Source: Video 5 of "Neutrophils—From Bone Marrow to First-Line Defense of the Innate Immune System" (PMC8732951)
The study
A review of how neutrophils (PMNs) leave the blood, migrate through tissue and carry out their immune functions. The authors illustrate it with films of human neutrophils from in vitro chemotaxis experiments.

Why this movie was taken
It is a film illustration of neutrophil immune functions over time, alongside still images of the same type of experiment. Human PMNs are embedded in a type I collagen matrix and exposed to a gradient of the chemoattractant fMLP. Dihydrorhodamine 123 (DHR, red) reports production of reactive oxygen species (ROS). DAPI (blue) stains DNA and is used to assess NETosis, the release of nuclear DNA as extracellular traps. The colours are overlaid on a transmitted-light image. Single panel; scale bar 10 µm. The printed clock gives time of day and elapsed time, from 0:00:00 to 1:40:03 (about 100 min). The direction of the gradient in the frame is not stated. The file has no descriptive caption; it was identified from its file name and the text.

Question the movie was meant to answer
Do the neutrophils' movement, shape, ROS signal and DNA signal change during the recording, and if so, when and in which cells?

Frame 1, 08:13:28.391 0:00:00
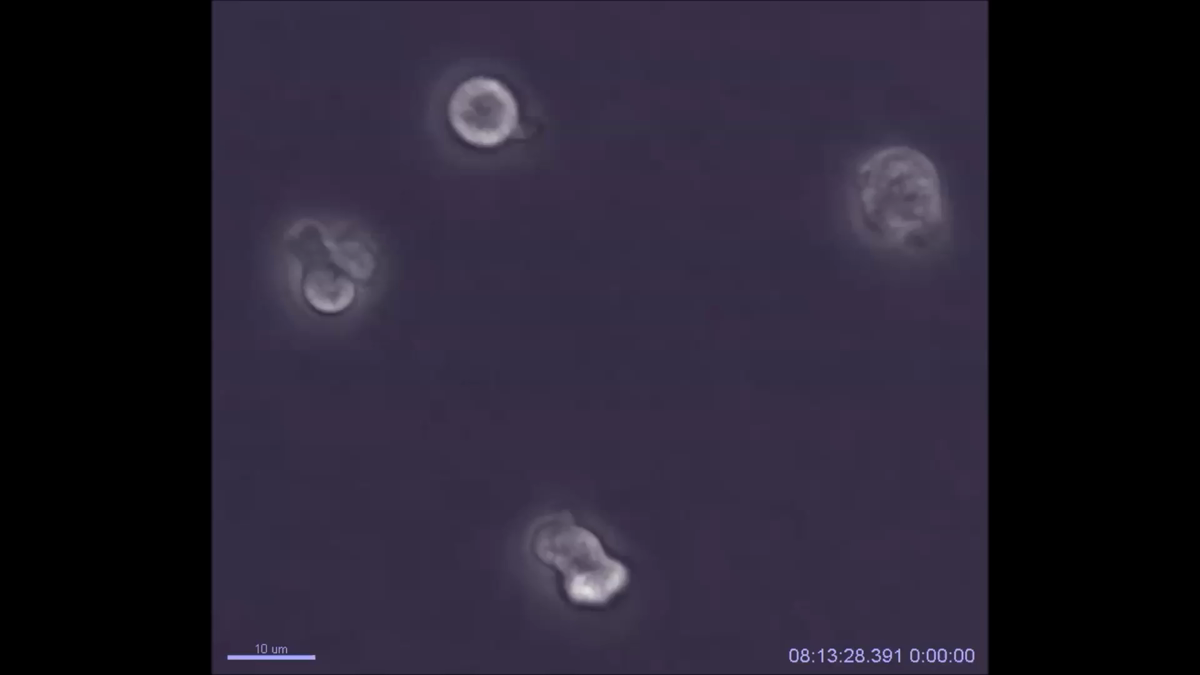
Four human neutrophils sit in a collagen I matrix that stands in for interstitial tissue, and fMLP, a formyl peptide that mimics bacterial products, is supplied as a gradient. From other work, fMLP binds the Gi-coupled receptor FPR1. Downstream PI3K and Rac drive actin assembly at a leading edge, RhoA and myosin contract the rear, and the same receptor can activate NADPH oxidase to make superoxide. Oxidants convert DHR to fluorescent rhodamine, so its signal reports accumulated oxidation. DAPI enters intact cells poorly, so bright DNA would suggest a leaky membrane or released chromatin. The experiment asks whether and when each cell passes from migration to oxidative burst to NETosis.

At the start, no cell shows clear DHR or DAPI signal, so there is no detectable burst and no exposed DNA. The cells already differ in shape. The lowest is elongated with a waist, as when a neutrophil polarizes or squeezes through matrix, and the leftmost has a rounded body with lobed protrusions. The uppermost is a compact sphere about 8 µm across with one small projection, so it is probably resting or weakly polarized. The rightmost is broader, with coarse internal texture, perhaps spread and activated, though focal depth could contribute. Movement cannot be judged from one frame.

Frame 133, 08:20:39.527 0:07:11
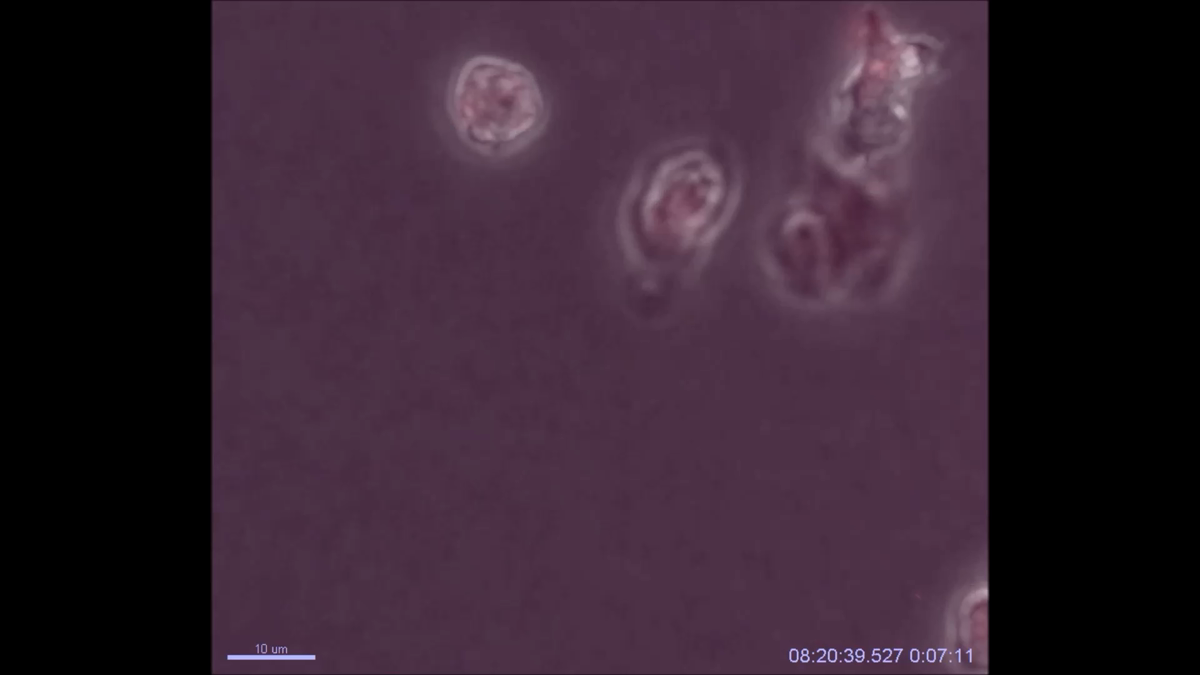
The neutrophils are now migrating and producing oxidants at the same time. The lowest cell crawls about 45 µm to the field edge, reaching roughly 14 µm/min after 2 min, while the leftmost cell changes course and ends near the upper group. Their repeated elongation and rounding fits amoeboid crawling, probably Rac-driven actin protrusion alternating with myosin contraction.

DHR rises above the also brightening background, clearly in the rightmost cell by 4:25 and in all four by 6:05. This suggests NADPH oxidase activation, though light-driven dye oxidation could contribute. The uppermost cell barely moves, but between 4:25 and 6:05 it loses its smooth outline and gains DHR, then swells to about 10 µm across, so a burst does not require migration.

A fifth neutrophil first shows at the upper border by 5:32, crawls in after 6:05 and abuts the spread rightmost cell, its narrow, DHR-bright process probably a trailing uropod. Their headings differ, so the gradient direction is unclear. No cell shows DAPI-positive DNA, so there is no sign of NETosis.

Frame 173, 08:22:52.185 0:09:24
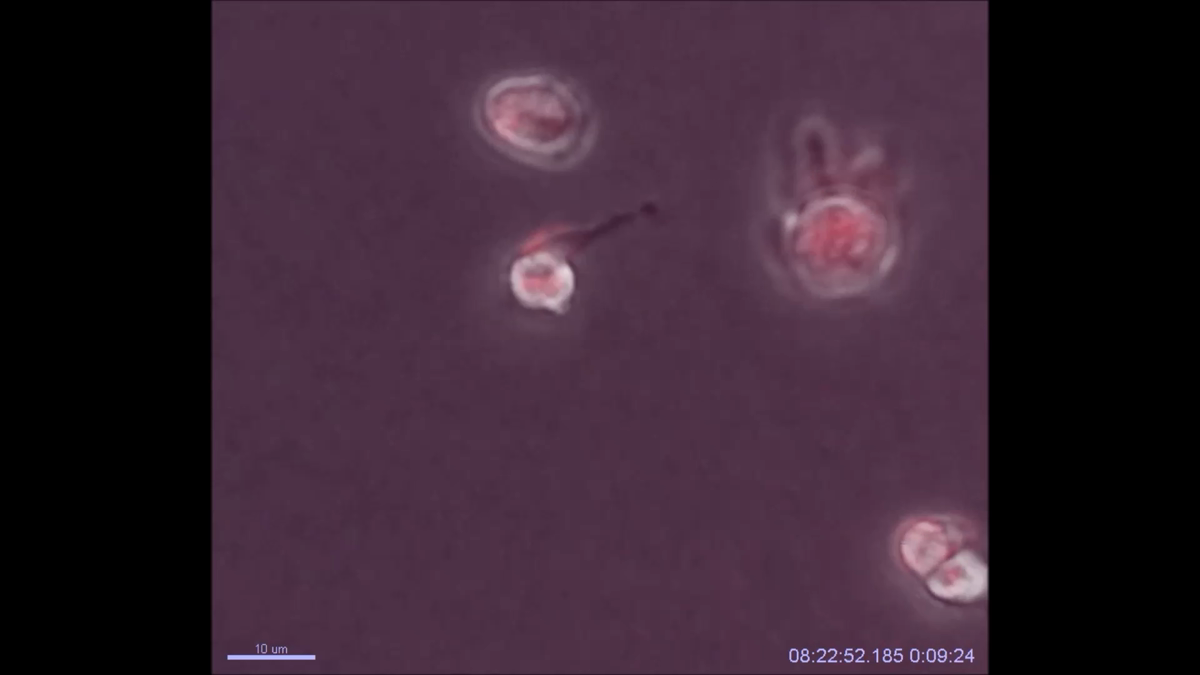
The neutrophils keep migrating while their oxidant signal builds, so the burst has not stopped motility. The middle cell reverses its front–rear axis: its process first points away from the right-hand pair, then by 8:17 a small tail trails from the end facing that pair. The body travels about 18 µm away from it. From 8:51 the tail tip stays nearly fixed while the tail stretches beyond 10 µm, suggesting a uropod still anchored to collagen as actin-driven protrusion and myosin contraction pull the body forward. DHR is concentrated near the tail's base, perhaps because granules or cytoplasm collect there.

The uppermost cell rounds up, then elongates and shifts about 4 µm, so it is no longer nearly stationary. The fifth neutrophil brings stronger DHR with it as it moves onto the spread cell. By 9:24 the brightest DHR lies in a round, sharp body where the spread cell had been, with faint folds behind it, so the newcomer has probably crossed over. The two outlines merge on the way, so which cell is now the lower one is unresolved. The neutrophil that had reached the field border, never fully out of view, turns back along it; by 9:24 a cleft separates two DHR-positive bodies, either two touching cells or one constricted cell. No DAPI-positive chromatin appears.

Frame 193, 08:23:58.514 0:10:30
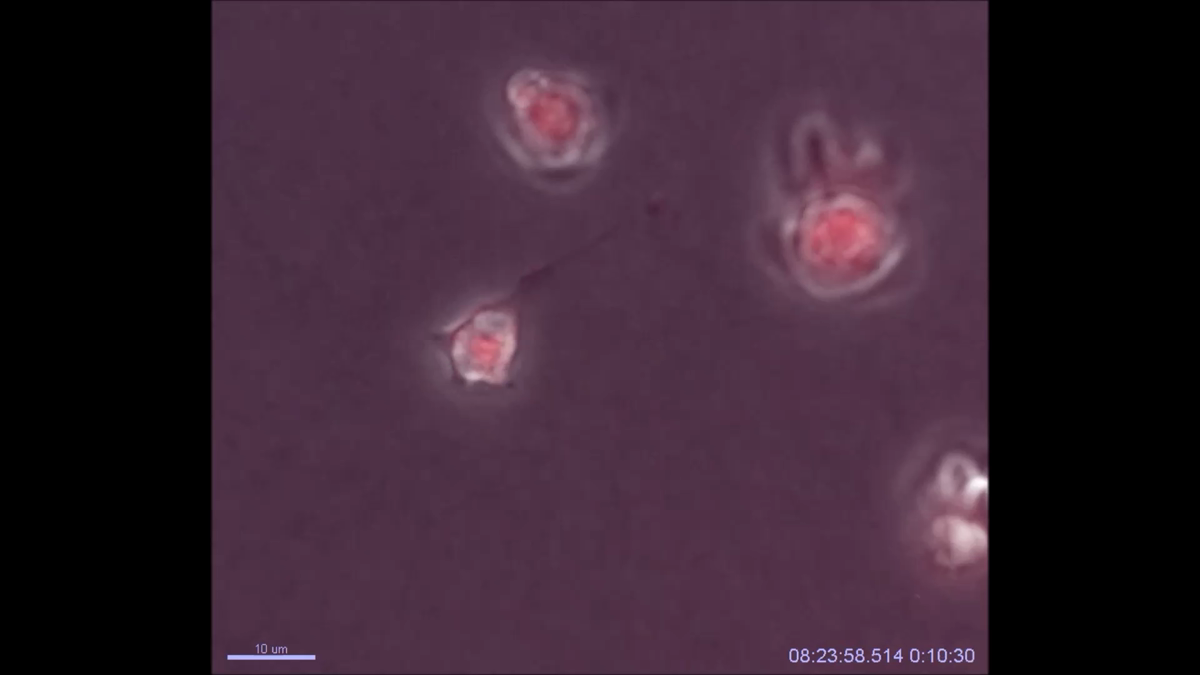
The middle neutrophil keeps crawling while its rear stays anchored, drawing the uropod into a thin tether. Its body elongates to about 15 µm by 9:57, then shortens to a compact cell with small pointed protrusions, having advanced about 10 µm in 66 s. The tail tip barely moves, so the tether stretches to roughly 18 µm and fades just short of the tip. Front protrusion and body contraction are probably outpacing rear detachment; the tip may be tearing off as a membrane remnant, though a thread too fine to resolve could still connect it. DHR near the tail base persists at 9:57, then lies mainly in the body, perhaps as cytoplasm or granules are drawn forward.

The uppermost cell pushes out a rounded lobe, initially DHR-positive, while its central DHR strengthens, as it does in the almost stationary lower cell of the right-hand pair. At the field border, a tapered, knob-tipped rear gives way to two lobes, leaving one or two cells unresolved. No DAPI-positive chromatin appears.

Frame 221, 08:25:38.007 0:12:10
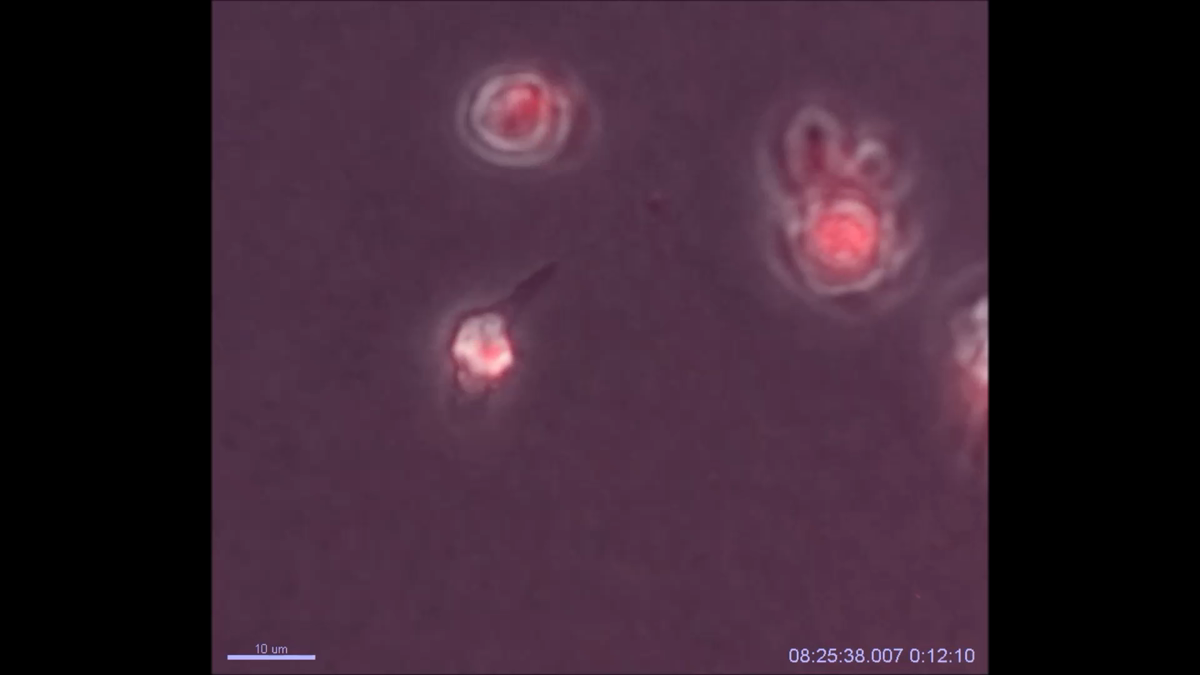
The middle neutrophil draws in much of its stretched uropod without letting go of its anchor. The tether still reaches toward the anchor at 11:03, but by 11:36 a thicker stub about 6–8 µm long holds most of the tail material, and at 12:10 only a very faint line runs on from it toward the former tip, which stays behind as a small spot. Cytoplasm has probably flowed back out of the tether, leaving a fine membrane thread on collagen. The body barely advances during this shortening, then pushes small protrusions from its opposite end by 12:10, perhaps renewing its front.

The uppermost neutrophil shifts about 4 µm toward its earlier lobe and rounds up, with DHR concentrated at the trailing side. The neutrophil at the field border is faster, about 10 µm/min toward the right-hand pair. Its continuous body and DHR-positive rear favour one previously constricted cell, though part is hidden. The lower cell of the pair stays put while its central DHR strengthens, so oxidation and migration remain loosely coupled. No DAPI-positive chromatin appears.

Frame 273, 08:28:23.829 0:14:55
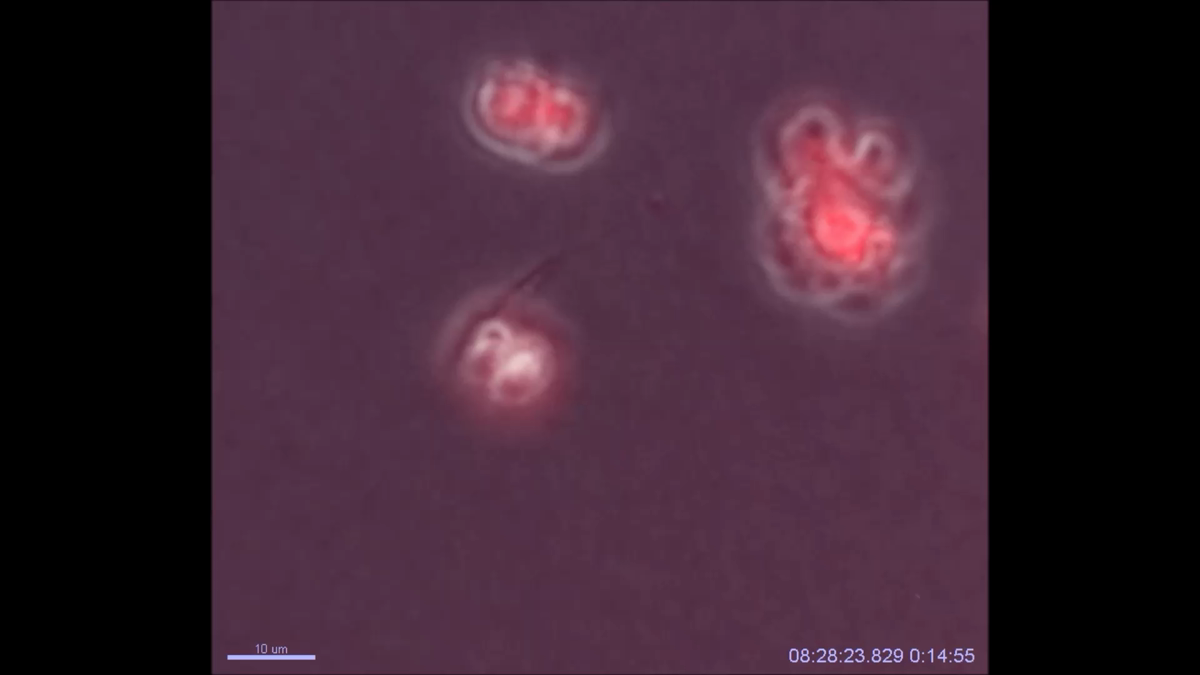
The middle neutrophil keeps remodelling but makes little headway, perhaps because its rear is still held. It pushes out to one side by 12:43, broadens that way by 13:16, then swings back into a lobed, rounded body only about 4 µm from its start. Its thinning tail keeps almost the same free end, with a faint line still running beyond it toward the old anchor, so adhesion through a fine thread persists. Its DHR blurs into a halo as its focus changes, so movement in depth is likelier than dye leakage.

The uppermost neutrophil elongates and by 14:55 has two DHR-rich lobes split by a cleft, probably one constricted cell. In the right-hand pair, the lower cell's smooth border becomes scalloped and extends 2–3 µm after 13:16, suggesting actin-driven spreading or blebbing. DHR broadens into the overlapping upper cell, so oxidation is increasing there too. The border neutrophil leaves by about 13:16. No DAPI-positive chromatin appears.

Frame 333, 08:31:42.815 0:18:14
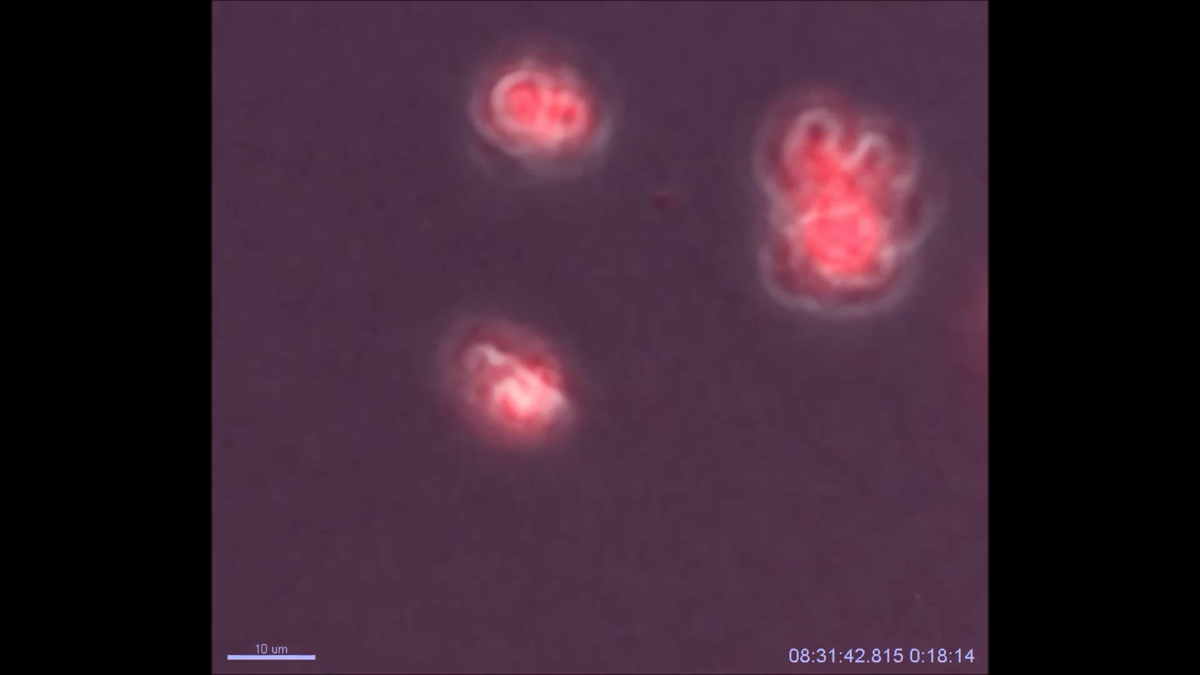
The middle neutrophil loses its visible tail and begins to repolarize. The tail fades and thins in place, its free end scarcely moving, and is gone by 17:08 while the spot at the old anchor stays put. Cytoplasm probably drained into the body before the last attachment failed, although a tail out of focus could also vanish. The cell raises two rounded lobes on its former tail side at 16:35, rounds up, then by 18:14 stretches obliquely with a tapered end. Its body has shifted only about 3–4 µm, so new protrusions have not yet produced sustained migration.

The other cells stay put while DHR intensifies. In the uppermost neutrophil two DHR-rich domains persist within one outline, supporting a single cell. The lower cell of the right-hand pair loses its scalloped border, so its earlier protrusions were transient, and DHR now fills much of both overlapping cells. Oxidant signal thus accumulates as locomotion slows, but this does not show that one causes the other. No DAPI-positive chromatin appears.

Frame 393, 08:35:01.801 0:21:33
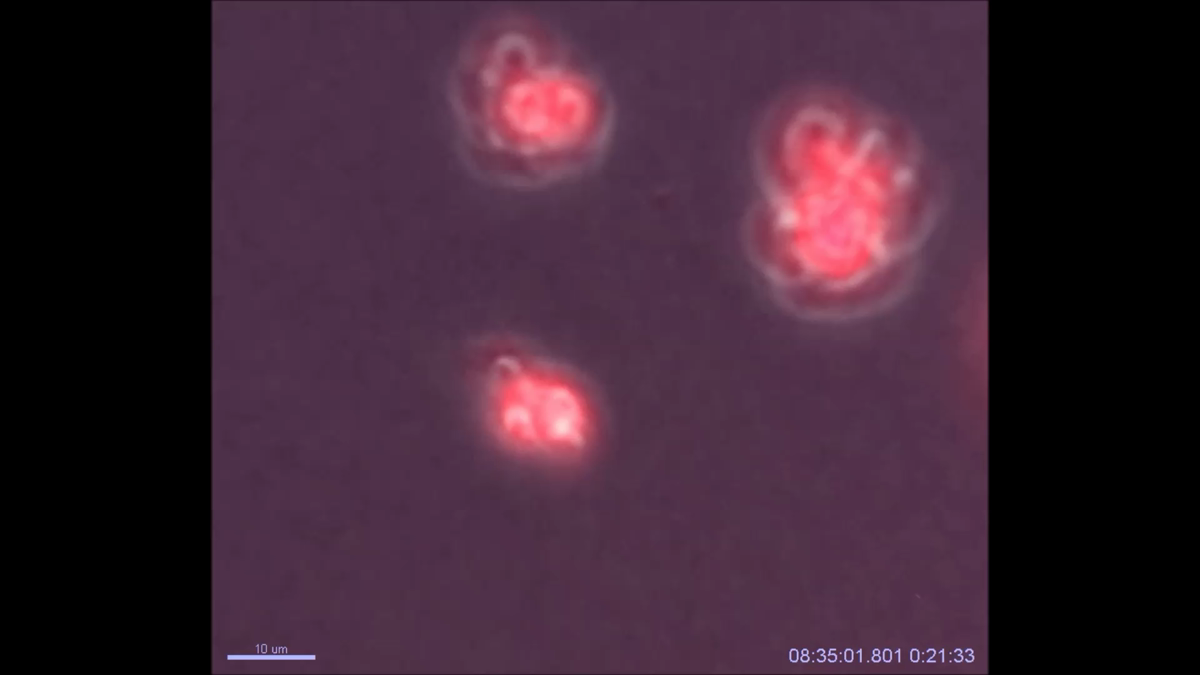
The uppermost neutrophil shifts from a compact shape to a spread one. By 19:54 a thin, DHR-poor margin extends around its bright core, and by 21:33 the cell measures roughly 18 µm across, up from about 14 µm, with a rounded lobe raised on its outer side. The core barely moves, so the cell is spreading rather than crawling, probably by actin-driven flattening while granules and nucleus stay central.

The middle neutrophil drifts about 4 µm, near 1.3 µm/min, leaving a small looped projection behind. Its paired lobes at 18:48 resolve into this one rear structure, so polarity is partly restored but migration remains slow. Its DHR brightens and fills the body, making two bright domains by 21:00.

In the right-hand pair, the lower cell pushes out a side lobe of about 2 µm. From 19:54 its core takes on a faint tint that could be the first DAPI signal, implying early dye entry, but DHR overlap makes this uncertain. No released chromatin is visible.

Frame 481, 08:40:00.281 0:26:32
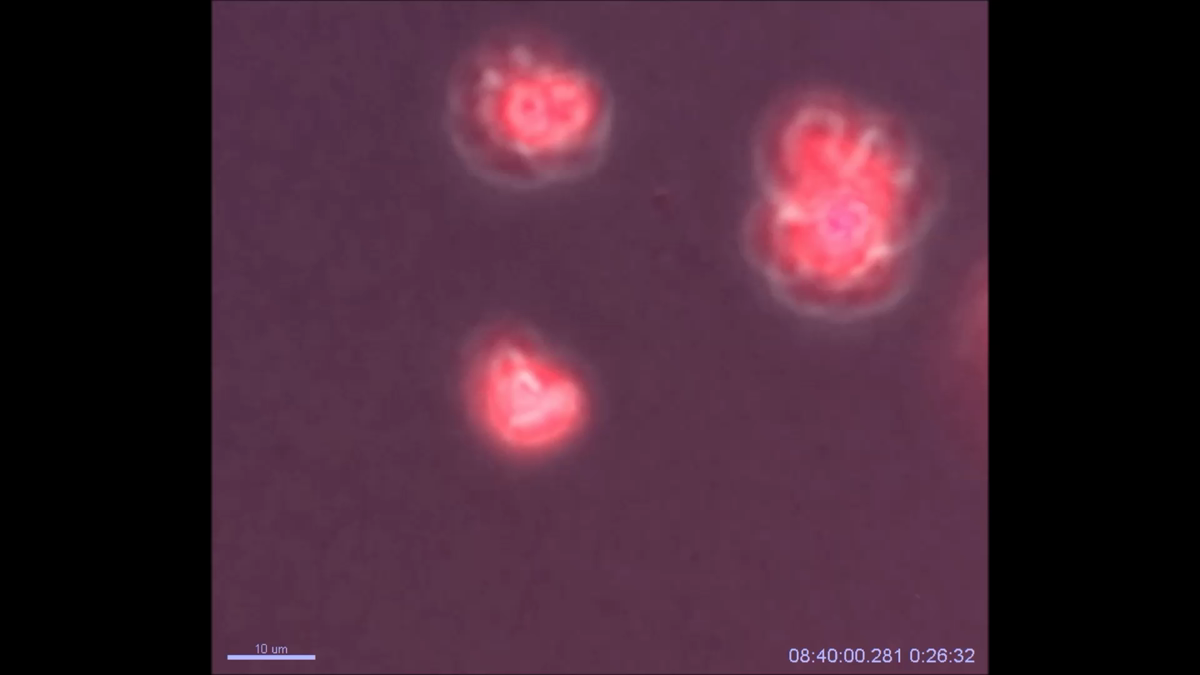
The lower cell of the right-hand pair now shows the first convincing DAPI signal, so dye is reaching its DNA. The faint tint reported earlier strengthens slowly to 24:52, then nearly doubles by 26:32, when it marks a compact core about 4 µm across. The cell still holds strong DHR, so slow entry of DAPI through a mostly intact membrane is likelier than rupture, although early leakiness could contribute. The cell keeps its spread margin and the signal stays inside, so neither NETosis nor another form of death is established and no chromatin is released.

The uppermost neutrophil retracts its raised lobe by 23:13 but stays about 18 µm wide around a fixed core, so only the lobe was transient.

The middle neutrophil repeatedly remodels its looped projection, enlarging it into a DHR-poor, bleb-like lobe at 23:13, then rounds up about 2 µm toward it. This weakens the earlier reading of a restored rear: polarity is unstable and migration has nearly stalled. Its DHR remains strong without visible DAPI.

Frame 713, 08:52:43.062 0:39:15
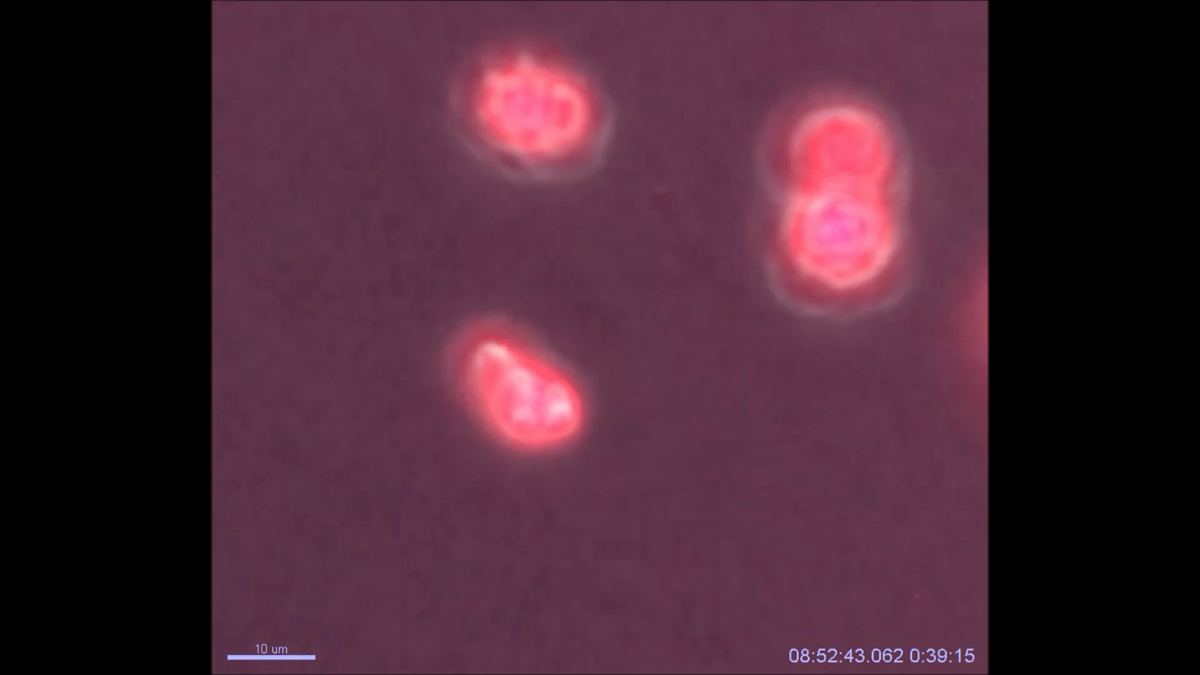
The neutrophils round up and settle while weak DAPI signal appears at the DNA of more of them. All still hold strong DHR, which is brightest over the widest area at about 31–37 min, so slow dye entry through mostly intact membranes is likelier than rupture. In the right-hand pair, the upper cell's folds and thin side margin withdraw between 32:37 and 37:02, fitting loss of cytoskeletal support for its protrusions, and the lower cell's side lobe shrinks by 39:15. Two stacked, smooth bodies about 11–12 µm wide remain, though the lower cell keeps part of its thin outer rim. Its DAPI-positive core strengthens until about 37 min and broadens to about 5 µm, perhaps from nuclear swelling, although brighter staining would also look larger. The upper partner stays DHR-bright without clear DAPI, so oxidation alone does not predict dye entry.

The uppermost neutrophil gains a central DAPI tint from about 28 min while its outer margin changes little. The middle cell stretches slowly away from the pair, its near end staying put, and shows fainter, uncertain DAPI from about 34 min. All DAPI stays inside the cells, so no trap has been released.

